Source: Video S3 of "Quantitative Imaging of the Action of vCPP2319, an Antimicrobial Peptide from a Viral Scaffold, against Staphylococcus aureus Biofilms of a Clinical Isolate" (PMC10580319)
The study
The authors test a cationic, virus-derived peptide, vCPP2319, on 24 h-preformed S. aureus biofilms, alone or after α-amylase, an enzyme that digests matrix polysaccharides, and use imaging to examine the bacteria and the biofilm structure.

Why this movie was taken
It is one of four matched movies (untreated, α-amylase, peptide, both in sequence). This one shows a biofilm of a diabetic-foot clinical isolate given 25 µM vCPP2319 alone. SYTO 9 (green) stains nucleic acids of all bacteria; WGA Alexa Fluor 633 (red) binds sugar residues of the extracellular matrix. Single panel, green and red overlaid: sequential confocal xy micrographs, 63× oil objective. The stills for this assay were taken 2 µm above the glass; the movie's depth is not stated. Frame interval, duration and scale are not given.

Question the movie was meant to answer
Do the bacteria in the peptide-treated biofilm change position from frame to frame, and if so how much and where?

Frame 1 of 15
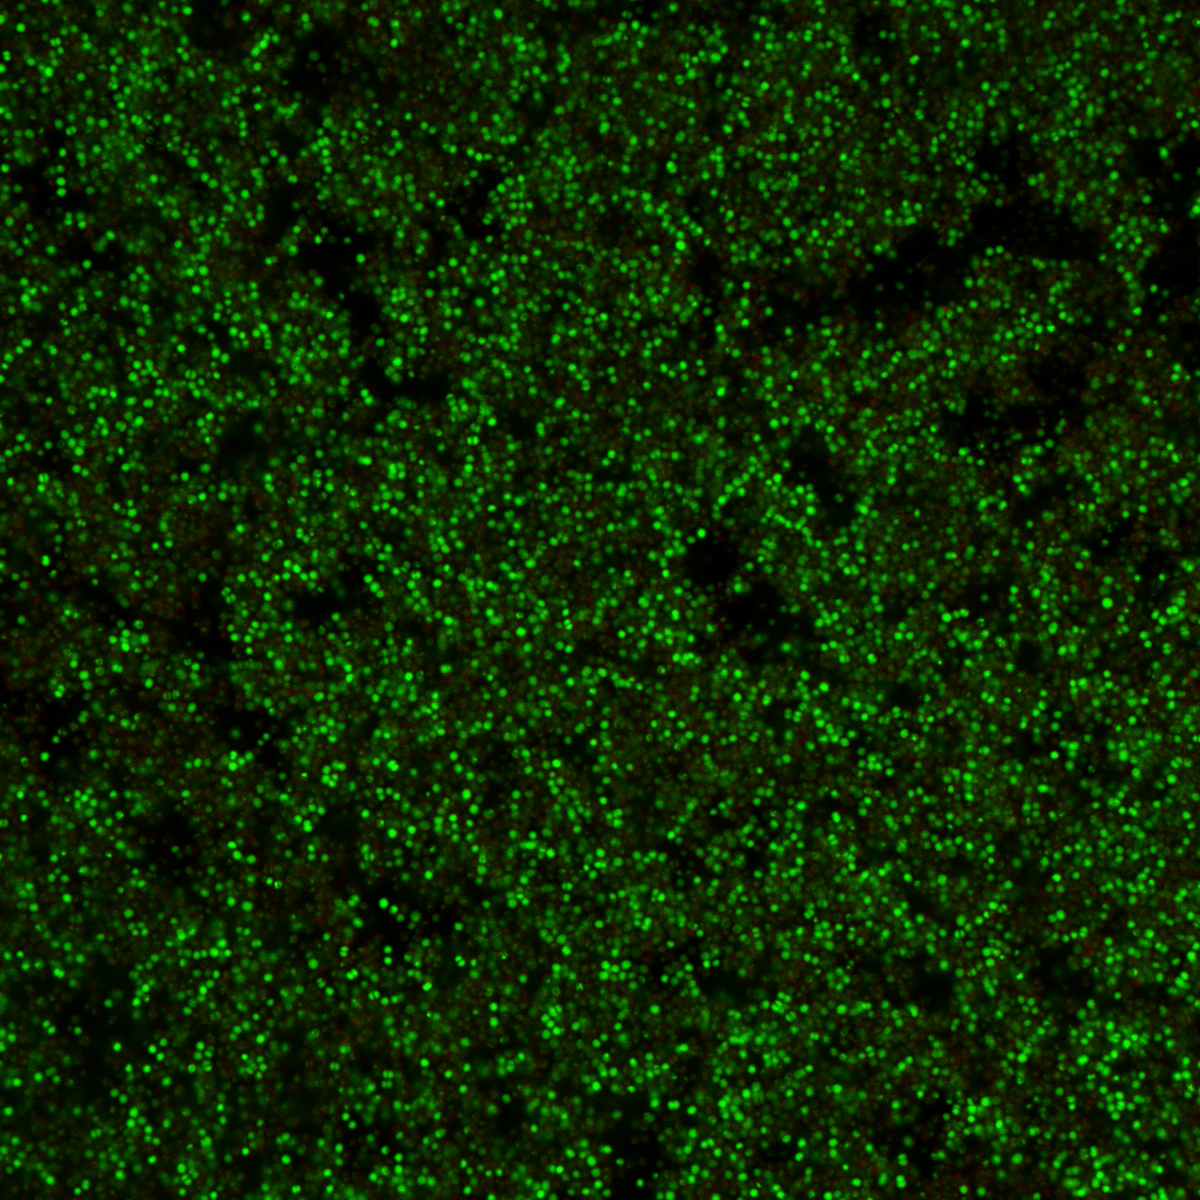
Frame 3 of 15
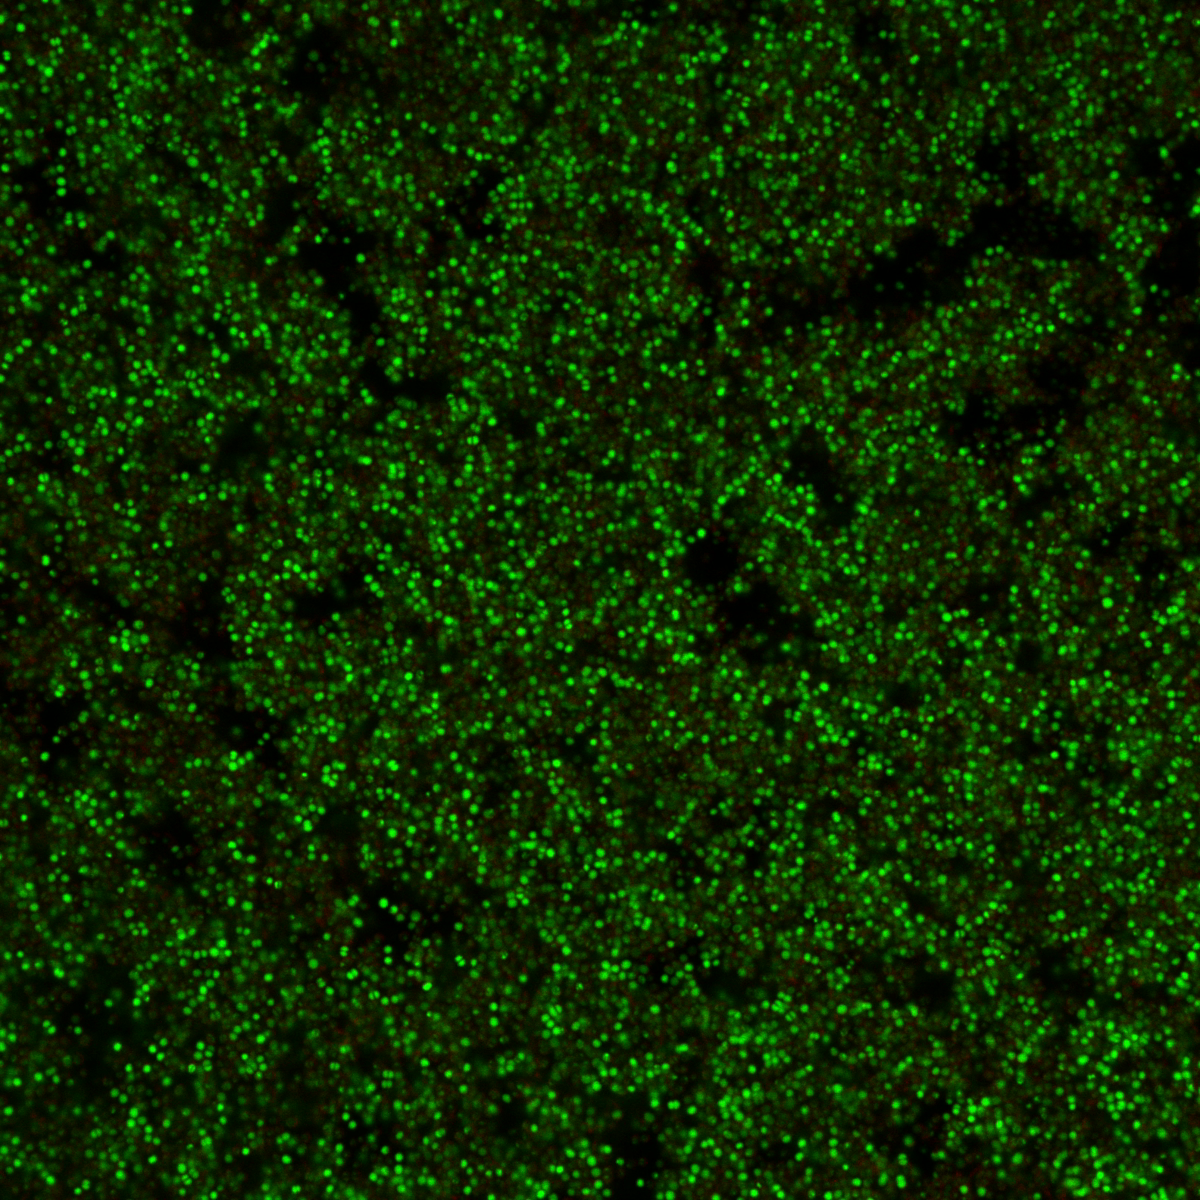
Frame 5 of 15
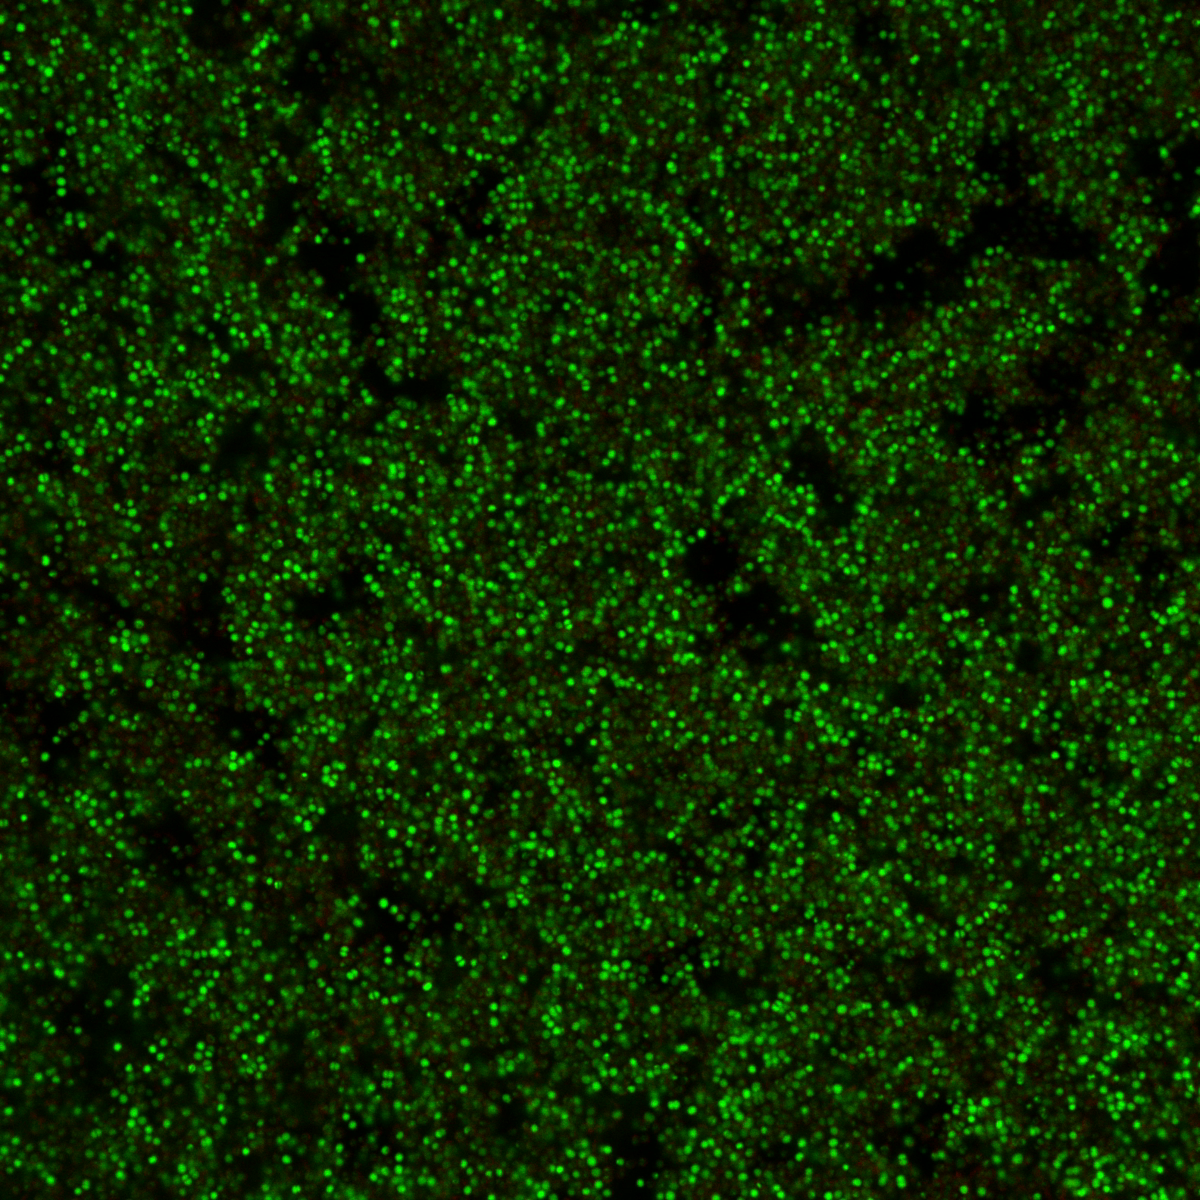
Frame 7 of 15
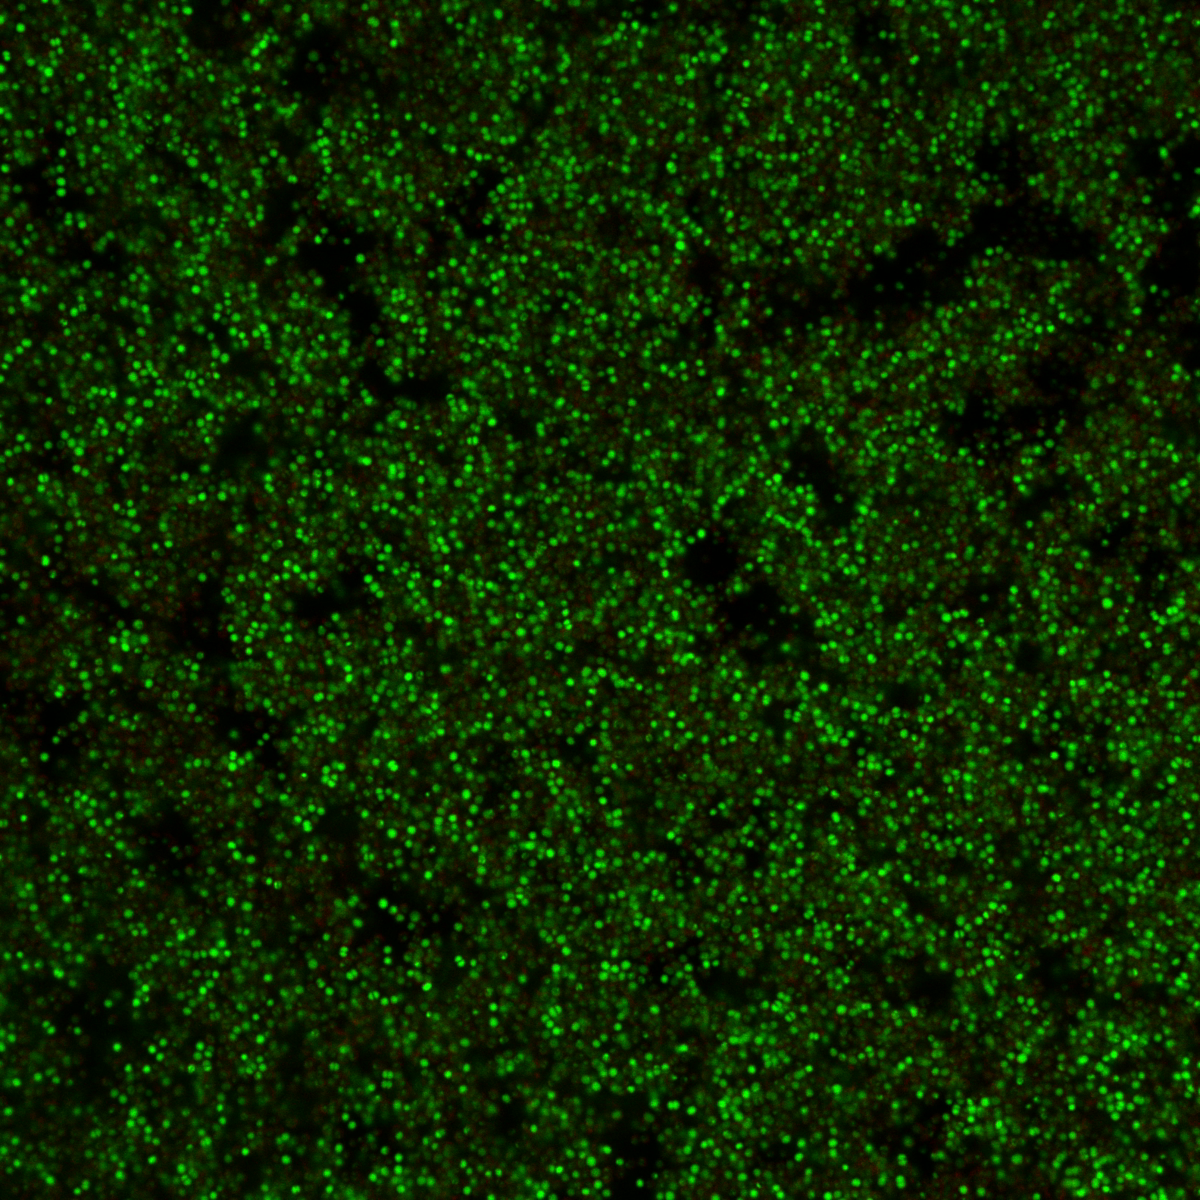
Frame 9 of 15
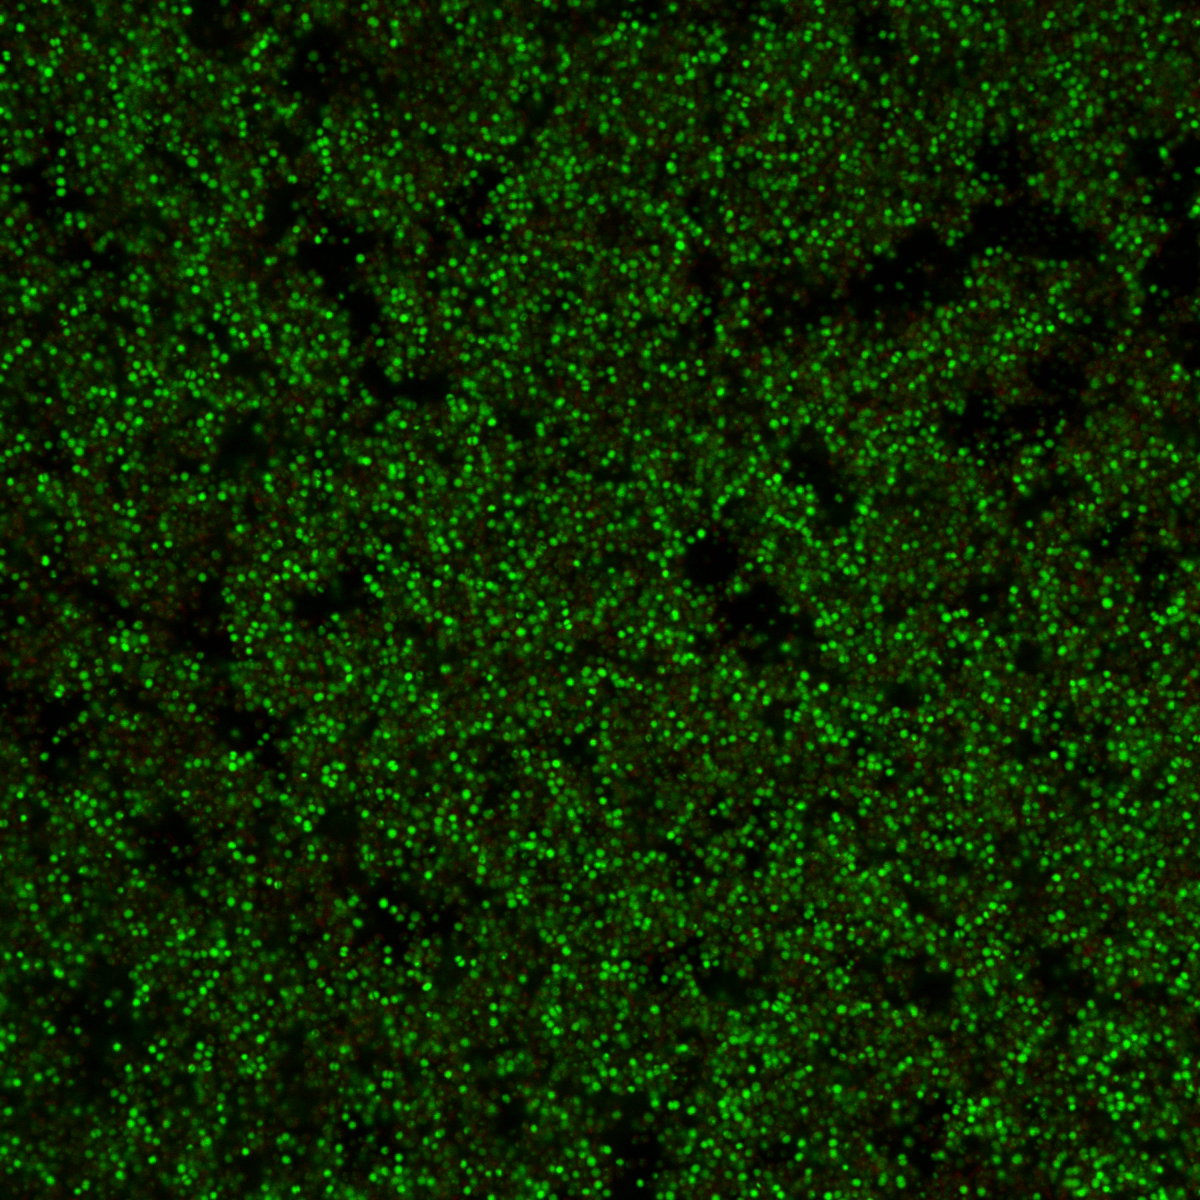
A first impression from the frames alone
Single cocci lose SYTO 9 one at a time, in place, and almost none gain it. Seen: the tracked count of cocci that lost more than half their layer-relative SYTO 9 rises from 7 (frame 7) to about 20, 36, 58 and 80 (frame 15) of about 2,600. The cells fade over several frames, do not move sideways and keep their outline. Almost none brighten. Known: random bobbing in depth should give gains as well as losses, and uniform bleaching should spare no cell. Inference: the one-way, cell-by-cell loss fits nucleic acid or dye leaking through a damaged membrane inside an intact wall. The notes put the untreated movie nearer 1%, but imaging settings may differ. Selecting bright cells at the start also biases the count toward losses, so the asymmetry needs a control.

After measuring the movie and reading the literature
Single bacteria dim one-way, even without peptide
In one peptide-treated biofilm field 117 of 3,036 bright bacteria lost over half of their DNA-dye glow while only 2 of 2,796 gained it, but 38 of 3,272 in the untreated field did the same, so the fading is real while its cause (peptide, imaging light or dye bleaching) is untested.

What could not be tested comes first. These movies have no permeability dye, depth stack, light-dose series or replicate field, so why the cells dim is not known. The one available control for a peptide cause, the untreated movie, came out against it.

The dimming itself is real. Of 3,036 bright cocci chosen on the first frame of the peptide movie, 117 end below half their layer-relative brightness. Of 2,796 chosen on the last frame and followed backward, 2 had brightened that much. Planting 58 faders in reverse recovered them. Choosing bright cells did not create the asymmetry, and random bobbing in depth cannot explain it. At milder thresholds some gainers appear (276:28).

Fades take several frames and begin at scattered times. In 61 of 117 a delayed onset fits better than decay from frame 1; simulated first-order bleaching carrying real fluctuations gives 0 of 150. Yet 57 of the 117 traces are convex, as bleaching would give, and final brightness has no second peak. The population may be mixed. Faders do not cluster or favour gap edges.

The same one-way fading occurs without peptide, 38 of 3,272 against 1 of 3,015, and after amylase then peptide, 26 of 987 against 0 of 872. The best evidence on mechanism is also from the untreated movie: 14 of its 38 faders have a lectin-stained ring, and the ring stays within or close to the range of non-fading cells while green falls to 0.23-0.49. In those 14 cells the wall remains in focus while the signal goes. In the peptide movie none of 117 can be tested this way, and its faders lose some faint red contrast, so departure from the plane is not excluded there.

Fading is about three times commoner in the peptide field, also at matched displayed brightness. But there is one field per condition, and overall bleaching is 10.8% against 1.9%. Matched on bleaching, untreated has more faders. The excess cannot be assigned to peptide.

I put discrete per-cell loss at about 50% and uneven bleaching at about 33%. No leaked cloud is seen. The nearest paper opened reports bulk SYTO 9 bleaching, faster in dead cells; another reports minimal bleaching and phototoxicity in a similar confocal time-lapse, which weakens a general light effect. What remains new is that loss is uneven and asynchronous between single cells. The source's passages, Figures 4 and 5 and supplement do not report it.

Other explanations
1. Cell-to-cell variation in photobleaching, about 33%. For: gives no gainers; continuous tail; convex traces 57 of 117; SYTO 9 bleaches, faster in dead cells; the two movies with more median bleaching have more faders. Against: delayed onset in 61/117 vs 0/150 simulated first-order decays; fading also in S1 with 1.9% median bleaching. Bleaching that accelerates after damage would blend with the best explanation.
2. Cells leaving the focal plane or detaching, about 12% as main cause in S3. For: S3 has 0 ring-positive faders and S4 has 1; red contrast of S3 faders falls 0.54->0.28 while matched cells hold 1.00->0.99; their red patch correlation is lower, 0.78 vs 0.88; profile width cannot separate defocus from fading. Against: no compensating arrivals; 14 retained rings in S1; the S3 red fall (-0.26) is smaller than green-to-red crosstalk predicts (-0.65); residual peak in place. One-way departure is not excluded in S3.
3. Selection bias or regression to the mean, <2%: backward selection gives 2, not about 117.
4. Focus or stage drift, <3%: scattered faders, steady neighbours, drift <0.4 px.
5. Peptide-driven permeabilisation explaining the S3 excess over S1, about 25% (overlaps the best explanation): confounded with light dose, gain and interval, all unstated.

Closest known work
Nearest: PMC4337318 (Stiefel 2015; passages read). SYTO 9 in S. aureus and P. aeruginosa loses 4-8% of bulk signal per 5 min, called bleaching, faster in dead than live cells; live and dead S. aureus equally bright with SYTO 9 alone. Same: dye, species, state-dependent loss. Differs: well averages. Left as new: the loss is uneven and asynchronous between single cocci in a biofilm, and in 14 untreated cells the WGA ring stays.
PMC6663011 (passages read): peptide-treated S. aureus shifts to Syto-9-low/PI-high over 150 min; melimine releases DNA/RNA. Differs: PI competes for sites, flow cytometry.
PMC9227517 (passages read): time-lapse confocal of SYTO 9-stained S. aureus biofilm, minimal bleaching and phototoxicity in imaging controls; this speaks against light damage being general.
PMC12284284 (passages read): uneven and hollow SYTO 9 staining in S. aureus biofilm cells, endpoint SIM.
PMC4243816 (passages read): SYTO 9 inhibits bacterial growth.
PMC7494787 (passages read): nothing on single-cell loss in what was read.
Nine searches returned no single-cell version; they cover open titles and abstracts only.

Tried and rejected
Radial width as a defocus test: rejected, naturally dim peaks match bright ones. Synthetic in-place dimming: poor match, real residues more compact (0.526 vs 0.625), so no shape argument is made; this counts against a simple uniform in-place dimming model or against the synthetic's background. Clustering and pair synchrony: none beyond chance (3 close S3 pairs). Dye release into surroundings: not seen. Gap-edge enrichment: none in S3. Ring retention in S3: untestable (0 of 117). S2: tracking invalid. Curve shape: mixed, 57 convex to 38 concave in S3.

